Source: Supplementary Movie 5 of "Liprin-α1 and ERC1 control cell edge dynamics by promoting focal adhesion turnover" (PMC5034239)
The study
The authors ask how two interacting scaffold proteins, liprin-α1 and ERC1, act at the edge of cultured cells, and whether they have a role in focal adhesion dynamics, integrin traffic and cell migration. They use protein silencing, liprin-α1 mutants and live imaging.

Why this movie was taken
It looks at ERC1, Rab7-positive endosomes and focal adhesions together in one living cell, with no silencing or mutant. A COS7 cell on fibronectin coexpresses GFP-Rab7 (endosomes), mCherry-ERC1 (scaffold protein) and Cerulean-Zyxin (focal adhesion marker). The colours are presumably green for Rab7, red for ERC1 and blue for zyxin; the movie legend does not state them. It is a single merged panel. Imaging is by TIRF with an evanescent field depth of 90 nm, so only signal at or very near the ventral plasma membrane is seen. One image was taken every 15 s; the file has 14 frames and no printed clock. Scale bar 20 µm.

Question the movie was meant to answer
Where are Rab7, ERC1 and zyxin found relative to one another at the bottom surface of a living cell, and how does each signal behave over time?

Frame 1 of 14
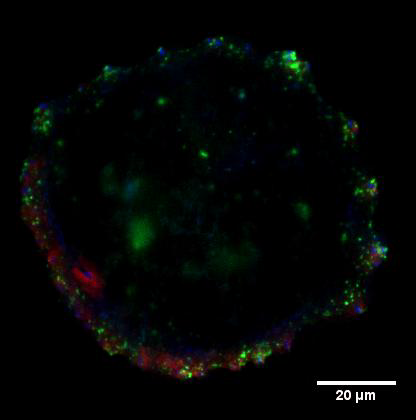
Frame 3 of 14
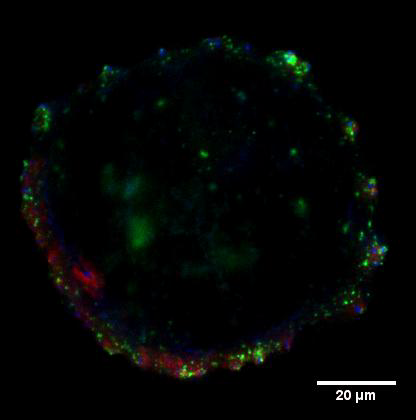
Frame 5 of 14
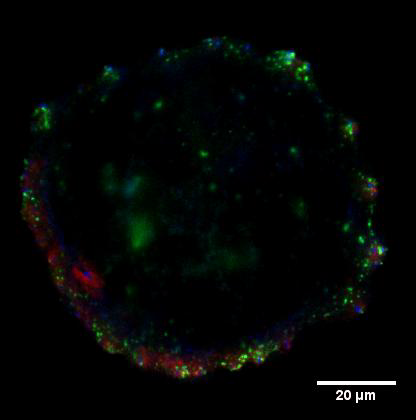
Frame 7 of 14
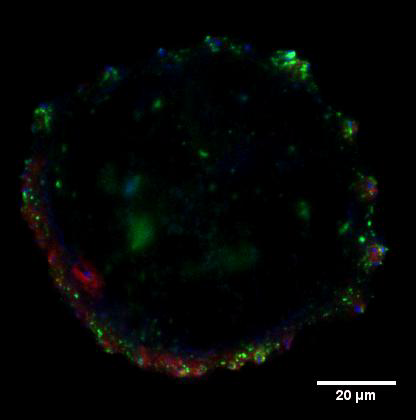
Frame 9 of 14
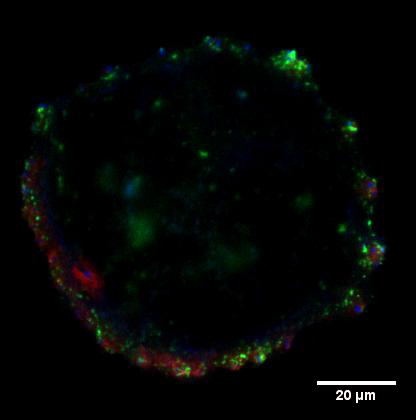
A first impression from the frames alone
A large Rab7 body moves between two stations and returns near its starting point. Seen: the larger Rab7 body shifts about 2 µm along the margin between frames 1 and 2. It stays near the new place through frame 9, apart from stretching around frame 7, then moves back over frames 10-11 close to its frame 1 level and remains there. The notes treat the two moves as separate steps, but together they look like one excursion and return, with a long dwell between fast moves. Known: late endosomes move both ways on microtubules and pause at tethers or crossings. Inference: two fixed capture sites, perhaps on one microtubule track, could explain it better than free diffusion, and the stretch at frame 7 may be opposing motor pull before the switch.

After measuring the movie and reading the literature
Rab7 endosome hops, rests, and hops back
One Rab7-marked endosome near a cell's edge jumped about 2 µm, sat almost still for nearly two minutes and jumped back, but this was seen once and the longer recording of the same cell gives no sign of two fixed stations, so ordinary stop-and-go traffic is the simplest reading.

The decisive tests are missing. The movie carries no microtubule, ER or motor label, transport is not perturbed, and frames are 15 s apart. Whether the dwell places recur could be checked for one endosome only, and no recurrence was seen.

What is seen is one excursion by one late endosome in one cell. It lies about 7 µm inside the right margin, moves 2.1 µm along it between frames 1 and 2, stays within a 0.38 µm radius until frame 9, and moves back 1.85 µm by frame 10. Stage drift is excluded and a neighbouring spot does not jump with it. A single main body is visible throughout.

The return is close at first, 0.48 µm from the start, but the later stay is not a firm one. The body becomes two-lobed, takes steps of about 1 µm, drifts, and is lost near Movie 6 frame 36 as focus falls. Movie 6 is the same recording with 15 extra frames before and after. In the earlier frames a large Rab7 body beside the ERC1 patch moves inward towards the frame 1 position. If it is the same body, about 70% likely because focus changes in between, the first 'station' was a point in passage. Fig. 7b is in line with this.

Statistics on this single track cut both ways. A Gaussian walk fits poorly (P 0.001), and so does a shuffle of its own steps (P 0.0004-0.008), which goes against a memoryless stop-and-go walk. When the pauses are kept and only the two jumps are re-aimed, the pattern is not rare (P 0.11 and 0.24), although the return alone is borderline in free directions (P 0.053). So pauses that confine the endosome are supported; two fixed places are not needed.

The frame 7 stretch precedes the reversal by 45 s and points diagonally, whereas the move is straight down. Elongation with relaxation during pauses is known from reconstituted vesicles (PMC10662051), so motor pull is possible; overlap of two vesicles is too.

In other cells, 5 of 58 tracks were flagged as out-and-back and 1 of those 5 could be followed by eye. None shows repeated dwelling at two places.

The paper calls Rab7 endosomes dynamic and mobile and shows this region without tracks; supplementary Figs S5 and S6 show distributions. I put ordinary stop-and-go transport at about 70% and two capture sites at about 12%. What is left as new is one measured path.

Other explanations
1. Two fixed capture sites on one track: about 12%. For: near-opposite jumps (168 degrees), f10 within 0.48 µm of f1, and the rarity under shuffled steps. Against: first place held for one frame in Movie 5, probably in transit; looser, drifting second stay; no third visit; n = 1.
2. Two endosomes exchanged or merged between frames: about 10%. For: 15 s gaps, two lobes at f11 and f13. Against: one main body of similar size in each frame, none left behind.
3. Simple free diffusion: about 4%. Against: P 0.001.
4. Drift, focus or display artefact for the two jumps: under 2%. Focus does affect Movie 6 f13-15 and the final loss.
Separate claim, opposing motor pull at f7: cannot tell, about 15%. For: PMC10662051 describes elongation, with pulsing and relaxation, during pauses before reversal, so a round shape at f8-9 does not exclude it. Against: one stretched frame 45 s before the move, diagonal while the move is straight down. Two overlapping vesicles fit too: the integrated signal rises 1431 to 1735 and falls to 1343.

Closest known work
Nearest opened: PMC10662051 (passages). Vesicles carrying dynein and kinesin-3 show runs, pauses and reversals in vitro; elongation occurs in pauses, and only 19% of 145 reversals were instantaneous. Same: run, pause, stretch, reversal. Differs: purified system, labelled tracks, fast imaging.
PMC12937800 (opened, passages): endosomes, lysosomes and other cargo in cells alternate short runs and long pauses. Same behaviour class; no test of two recurring places in the passages read.
Not opened, abstracts only: PMC9845747 (stop-and-go endosome motion), PMC9452499 (bidirectional lysosomes), PMC6669925 (actin patches and dendritic lysosome positioning).
Source PMC5034239: mobile Rab7 endosomes, this region shown, not tracked.
Left as new: only the measured path of this one endosome.

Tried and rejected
Drift and a local anchor do not explain the jumps. A general tracker flagged 5 of 30 Movie 5 puncta as out-and-back, but it mis-linked the focal body, and four of the five looked at lie in crowded or changing clusters, so no rate is claimed. A loose S7 tracker gave many returns and was replaced by a stricter one, whose 5 hits were checked by eye: 1 usable. My first nulls were read too favourably: the shuffled-step result speaks against a memoryless walk as well as against diffusion, so a dwell-preserving null was added. All P values are post hoc on one track. My earlier objection that a round shape at f8-9 rules out motor pull was withdrawn after reading a check.

